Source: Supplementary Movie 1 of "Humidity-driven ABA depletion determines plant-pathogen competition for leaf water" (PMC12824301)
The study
The authors examine how Arabidopsis thaliana leaves respond to a change in air humidity, and how this bears on infection by the leaf bacterium Pseudomonas syringae pv. tomato DC3000. They use mutants, gene expression, hormone measurements and calcium imaging.

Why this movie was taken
It is part of the tests of whether calcium signalling is involved in the response to humidity. It shows a whole, living two-week-old plant carrying 35S::GCaMP3, a calcium sensor for the cytosol (green, brighter when calcium rises). No bacteria are mentioned for this movie. The plant was exposed to high humidity and filming began immediately afterwards, so there is no stated pre-treatment period. It had been pre-exposed to light near the excitation wavelength for about 20 min to reduce responses to the imaging light. Single panel, fluorescence stereomicroscope, one frame about every 5 s (0.08 min); the printed clock runs from 0.00 to 16.24 min. Scale not stated.

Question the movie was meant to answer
Does cytosolic calcium in the leaves change during exposure to high humidity, and if so, when and where?

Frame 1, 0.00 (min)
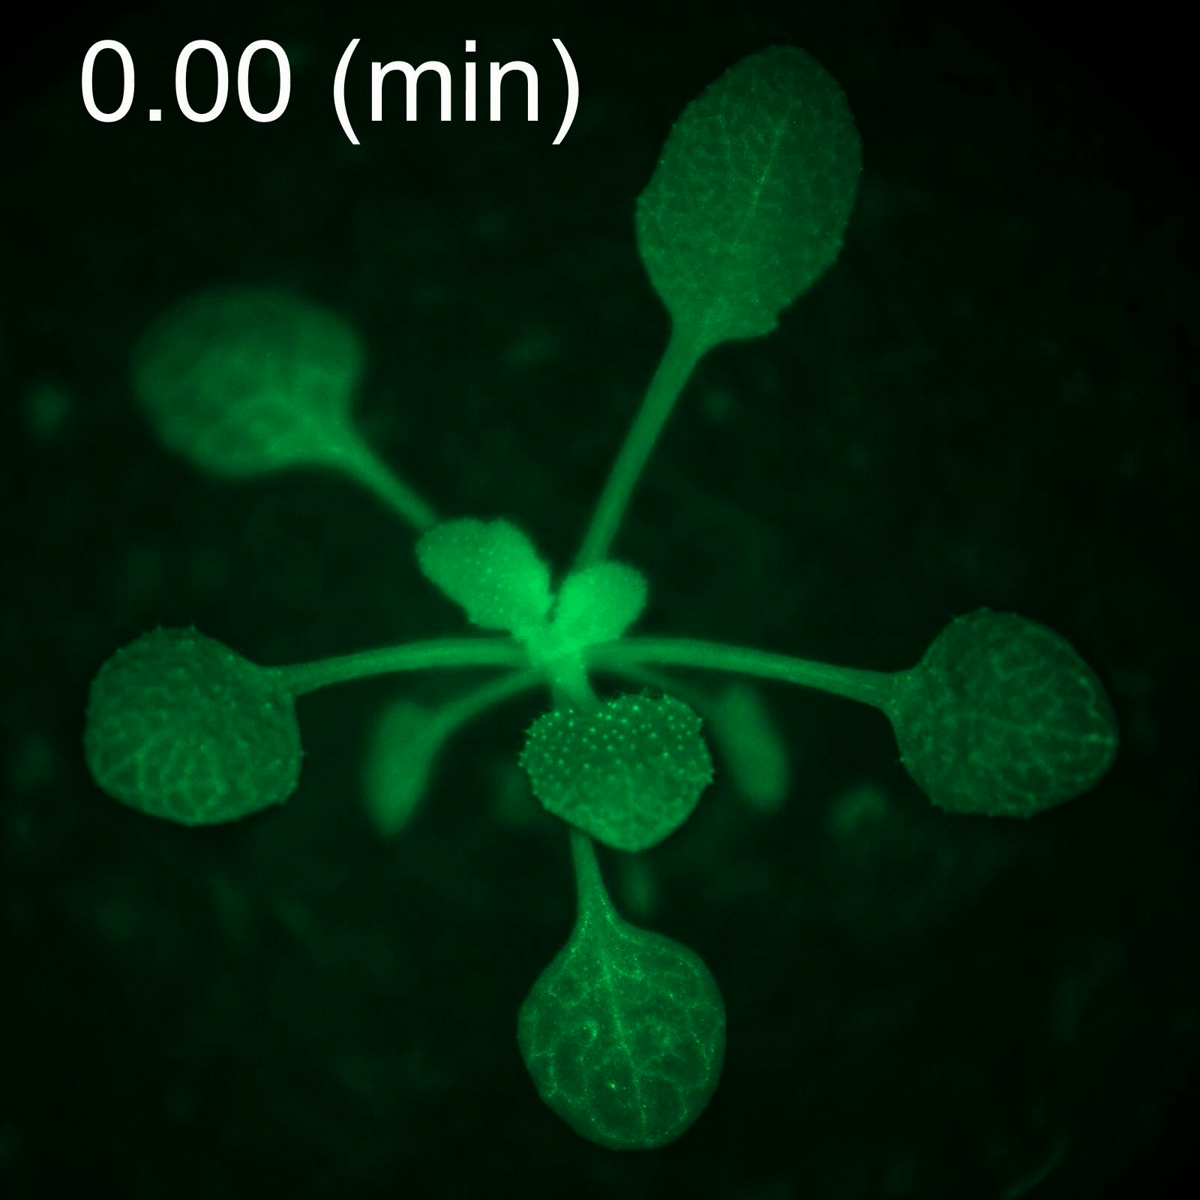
This two-week-old Arabidopsis rosette is a set of transpiring leaves linked by vascular tissue through their petioles to the shoot apex. Leaf cells normally keep cytosolic calcium very low, pumping it into the vacuole, ER and apoplast, so opening channels produces a rapid rise that calcium-binding proteins can decode. In dry air, evaporation through stomata holds leaf water under tension. Humid air cuts that loss, raising water status and probably turgor, and in other work it also triggers breakdown of abscisic acid, favouring stomatal opening. The experiment asks whether a calcium signal accompanies this shift.

At time zero, GCaMP3 gives a moderate signal throughout the plant, with no obvious wavefront. The youngest leaves around the apex are brightest, probably because their small, cytoplasm-rich cells are densely packed; expanded blades, whose cells are mostly vacuole, are dimmer. The points studding a young leaf are probably trichomes or their bases. One older blade has brighter veins and scattered spots, perhaps local calcium elevation already under way. Its smooth, hairless margin and few closed vein loops suggest it is a cotyledon (cotyledon veins form two to four loops, PMC11637768), whereas the elongate and round blades carry marginal hairs, as true leaves do. GCaMP3 reports intensity only, so expression and tissue thickness contribute to these differences. Humid exposure has already begun, so this frame is a starting reference rather than a true resting baseline.

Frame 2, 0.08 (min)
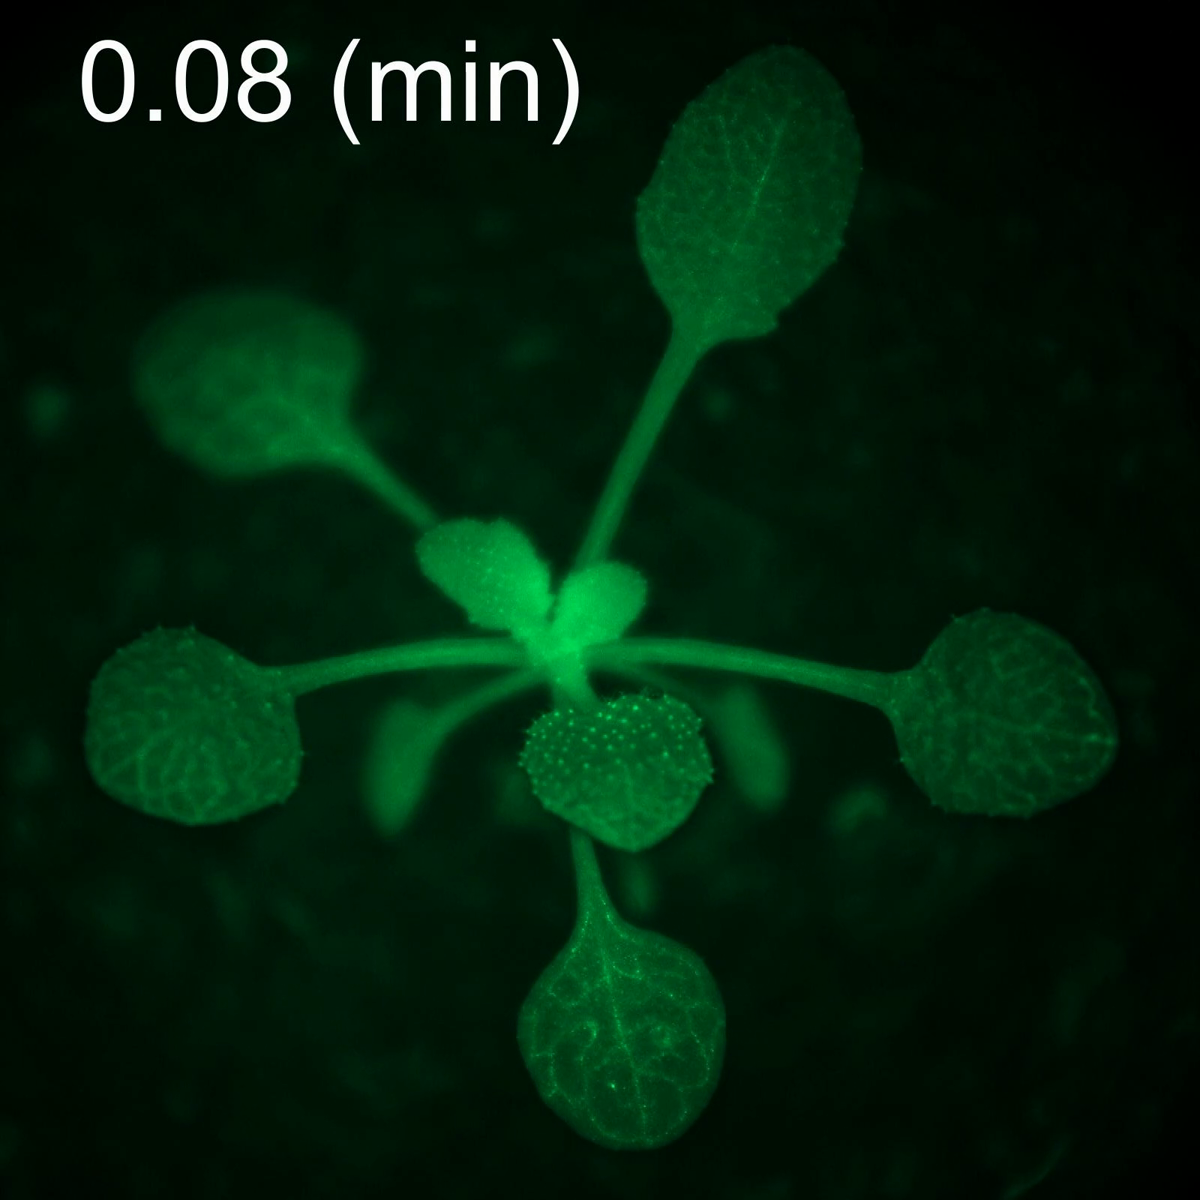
The leaves have not launched a visible calcium rise in these first five seconds; their GCaMP3 signal falls instead, by about an eighth in the expanded blades and somewhat less in most petioles and young leaves, with no front moving along the veins. A simultaneous drop in separate leaves is unlikely to be a signal spreading from one of them. The lamp is not the cause, because fluorescent specks around the plant keep their brightness. Cytosolic calcium might be settling after handling or the start of imaging light, as pumps return it to stores and the apoplast, but rapid light-driven dimming of the sensor protein would look the same.

The bright veins and spots in the older blade persist in the same places, as do the points on the young leaf. They could reflect sustained calcium elevation or simply tissue structure and sensor abundance. If humidity does trigger calcium entry, the response has not yet become visible at whole-leaf scale; humid air may still be replacing the drier layer at the leaf surface.

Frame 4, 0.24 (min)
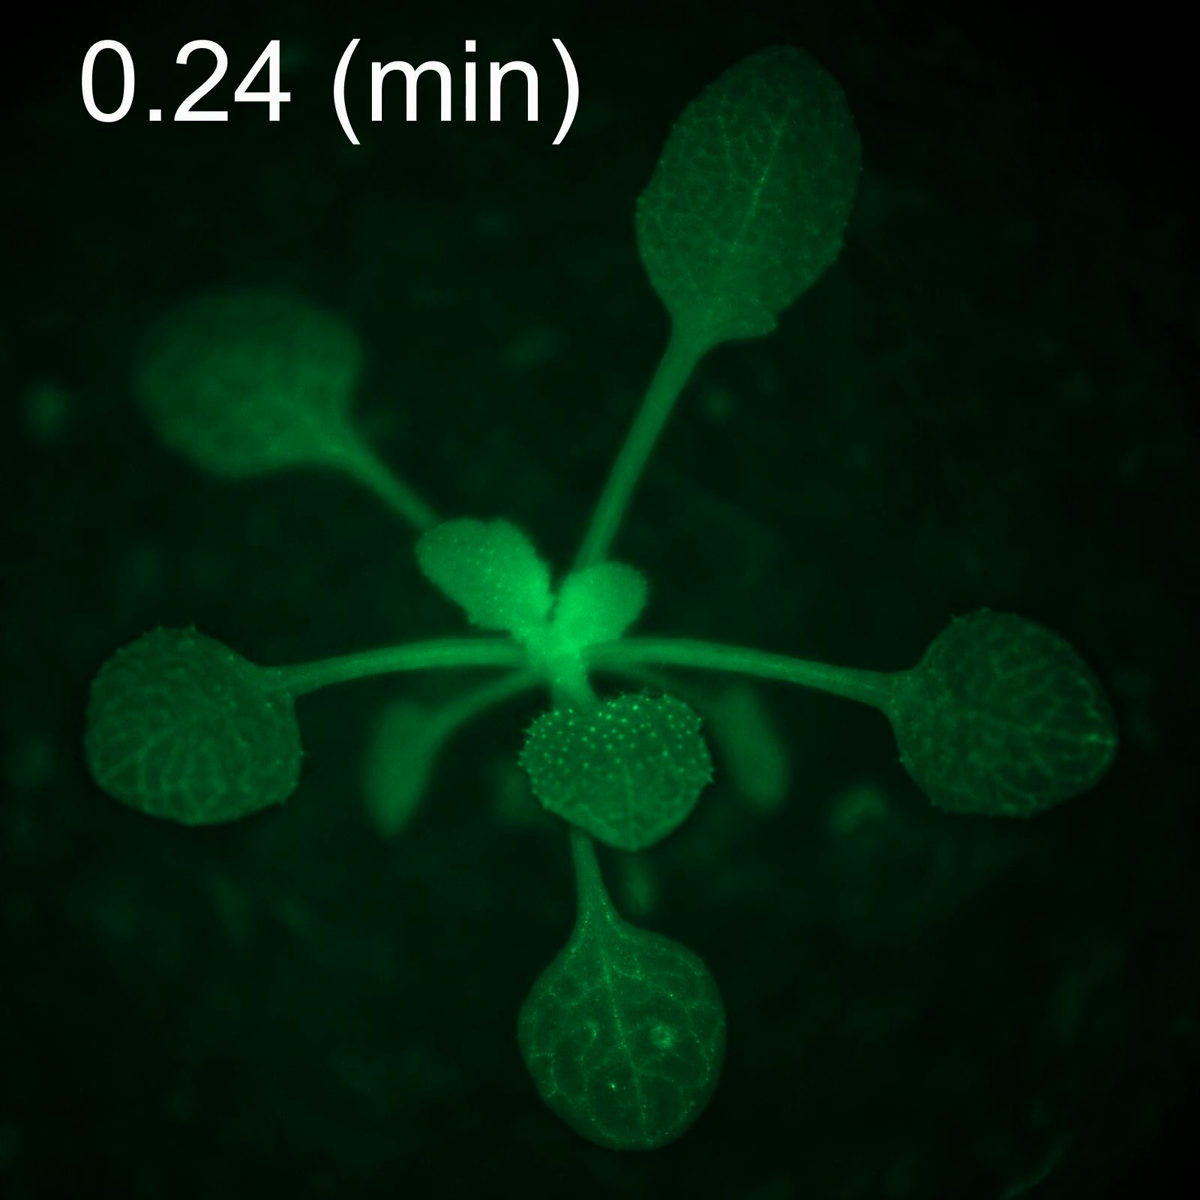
The older blade is now showing local calcium changes, while the rosette as a whole still has no spreading response. Beside its midrib, a small cluster of cells brightens in GCaMP3 over about ten seconds into a compact, roughly ring-shaped patch, while the patch on the other side of the midrib and much of the vein network fade. Opposite changes within one leaf cannot come from lamp drift or sensor fading alone, so this is probably calcium entering the cytosol in one group of cells. That revises the earlier suggestion that these spots might be only structure or sensor abundance.

The patch is still compact, with no front entering the midrib or petiole. Its cause is unclear: humidity, an earlier touch or a small injury could all open channels locally, and this leaf was already patchy at time zero. Elsewhere the dimming is fast and shared: the expanded blades have lost roughly a quarter of their starting signal in fifteen seconds, and the loss is already slowing. Such a quick, plant-wide settling fits calcium being cleared, or the sensor adjusting to the light, better than slow fading.

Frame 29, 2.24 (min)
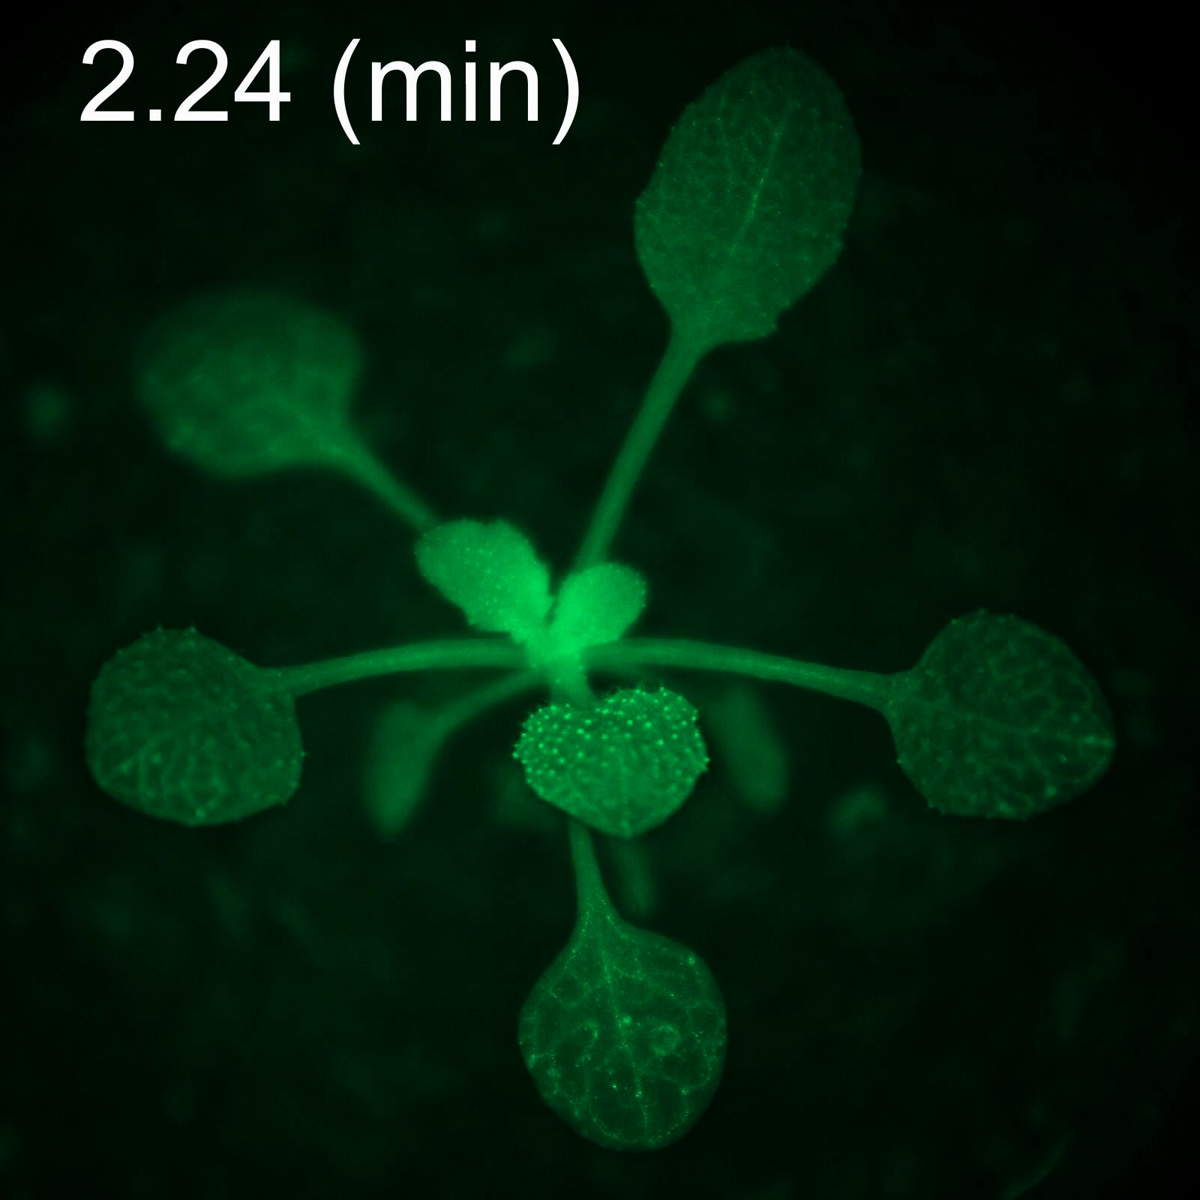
The young leaves now mount a broad calcium rise, strongest in the trichome-studded leaf. The opening dimming ends by about 0.5 min. From about 1.3 minutes GCaMP3 climbs by roughly a third in that leaf, and the smaller apical leaves gain somewhat less than a fifth over the same period, while the petioles gain only a few percent. This selectivity argues against drift in the imaging light. In other work, touched trichomes start calcium waves that spread outward from their bases at about 1 µm per second (PMC8904797); here the points and the tissue between them rise together, so many cells are probably admitting calcium in parallel. Rising turgor in humid air could stretch membranes and open channels, but the leaf also shifts slightly, so its new angle may account for part of the gain.

In the older blade, the compact patch has become a slowly expanding ring: its bright rim roughly doubles in radius by about 1.6 min while its centre dims, as expected if each ring of cells triggers the next and then clears its own calcium. The wave weakens and stays in its patch of blade. Small clusters also flare briefly in both round blades and across the older blade, suggesting local, asynchronous calcium entry and clearance. Their cause remains unresolved without a dry-air control.

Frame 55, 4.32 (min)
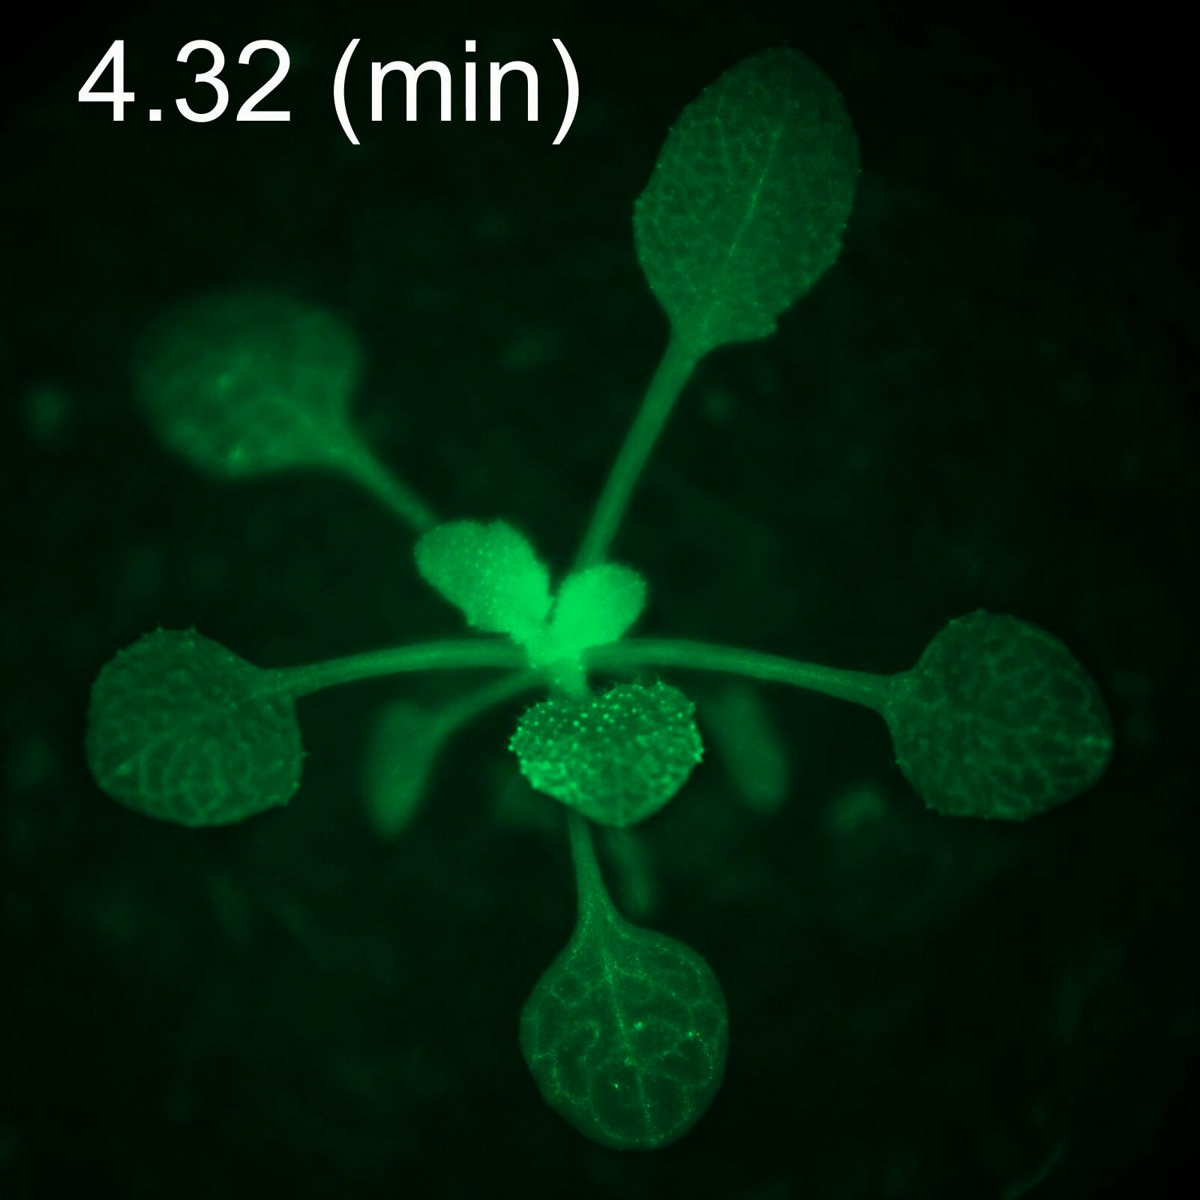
The trichome-studded leaf completes a first calcium pulse and begins a second, patchier one. GCaMP3 peaks there at about 2.2 minutes, then falls back until about 3.6 minutes as clearance overtakes entry. The larger apical leaf follows with its own peak near 3.3 minutes, and the elongate mature leaf swells gradually to about 30% above its earlier low by 3.5 minutes, so this early pulse reaches much of the rosette with different timing in each leaf. From about 3.7 minutes, clusters of blade cells in the distal half of the trichome-studded leaf form a bright mottle on both flanks, while the strip along the midrib lags. Tilt alone would not create such cell-scale patches. Arabidopsis leaves mature from the tip down, so distal cells may be more responsive because their stomata and air spaces are further developed; that is a guess.

A separate, out-of-focus blade beyond the apex shows shifting bright patches from about 2.7 minutes. The petioles drift up by roughly a tenth in total, without an ordered front, so separate local triggering seems likelier than a long-distance signal. In the older blade, the ring becomes faint and most spots fade, leaving the veins clearer, as expected if pumps are clearing calcium.

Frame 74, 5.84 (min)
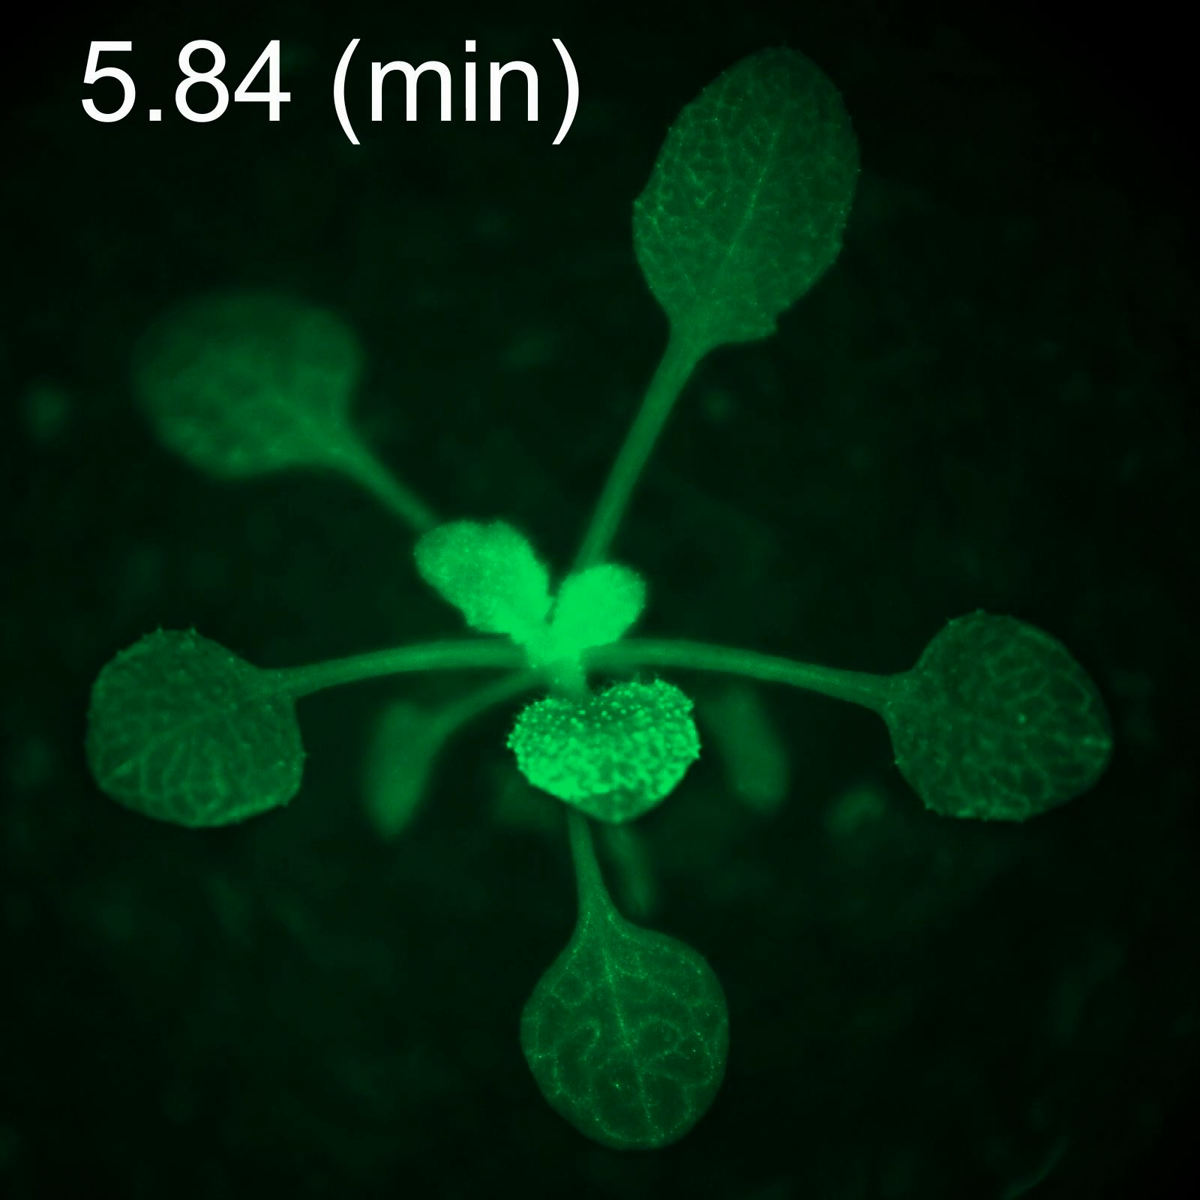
The young trichome-studded leaf now recruits many more cells into its calcium response, spreading from its flanks toward its midrib. GCaMP3 patches that began as separate clusters on both sides of the distal half multiply and partly merge, most clearly between about 4.8 and 5.4 minutes, and the midrib strip between them fills later, leaving a darker area at the very tip at 5.8 minutes. Tissue between the trichome points nearer the petiole remains dimmer. Cells probably open calcium channels faster than pumps can clear the ion. The order suggests either short-range spread from cell to cell, or a stimulus that reaches the flanks before the midrib.

The two apical leaves are also rising again, the second leaf-wide gain each has made, and the mature true leaves creep upward. Local spots, by contrast, are subsiding: the separate blade beyond the apex loses its patches, and the older blade loses most remaining spots while its veins stay visible. The petioles show no comparable rise, so the plant is still responding leaf by leaf, with brief local events in some mature blades and sustained recruitment in the young leaves.

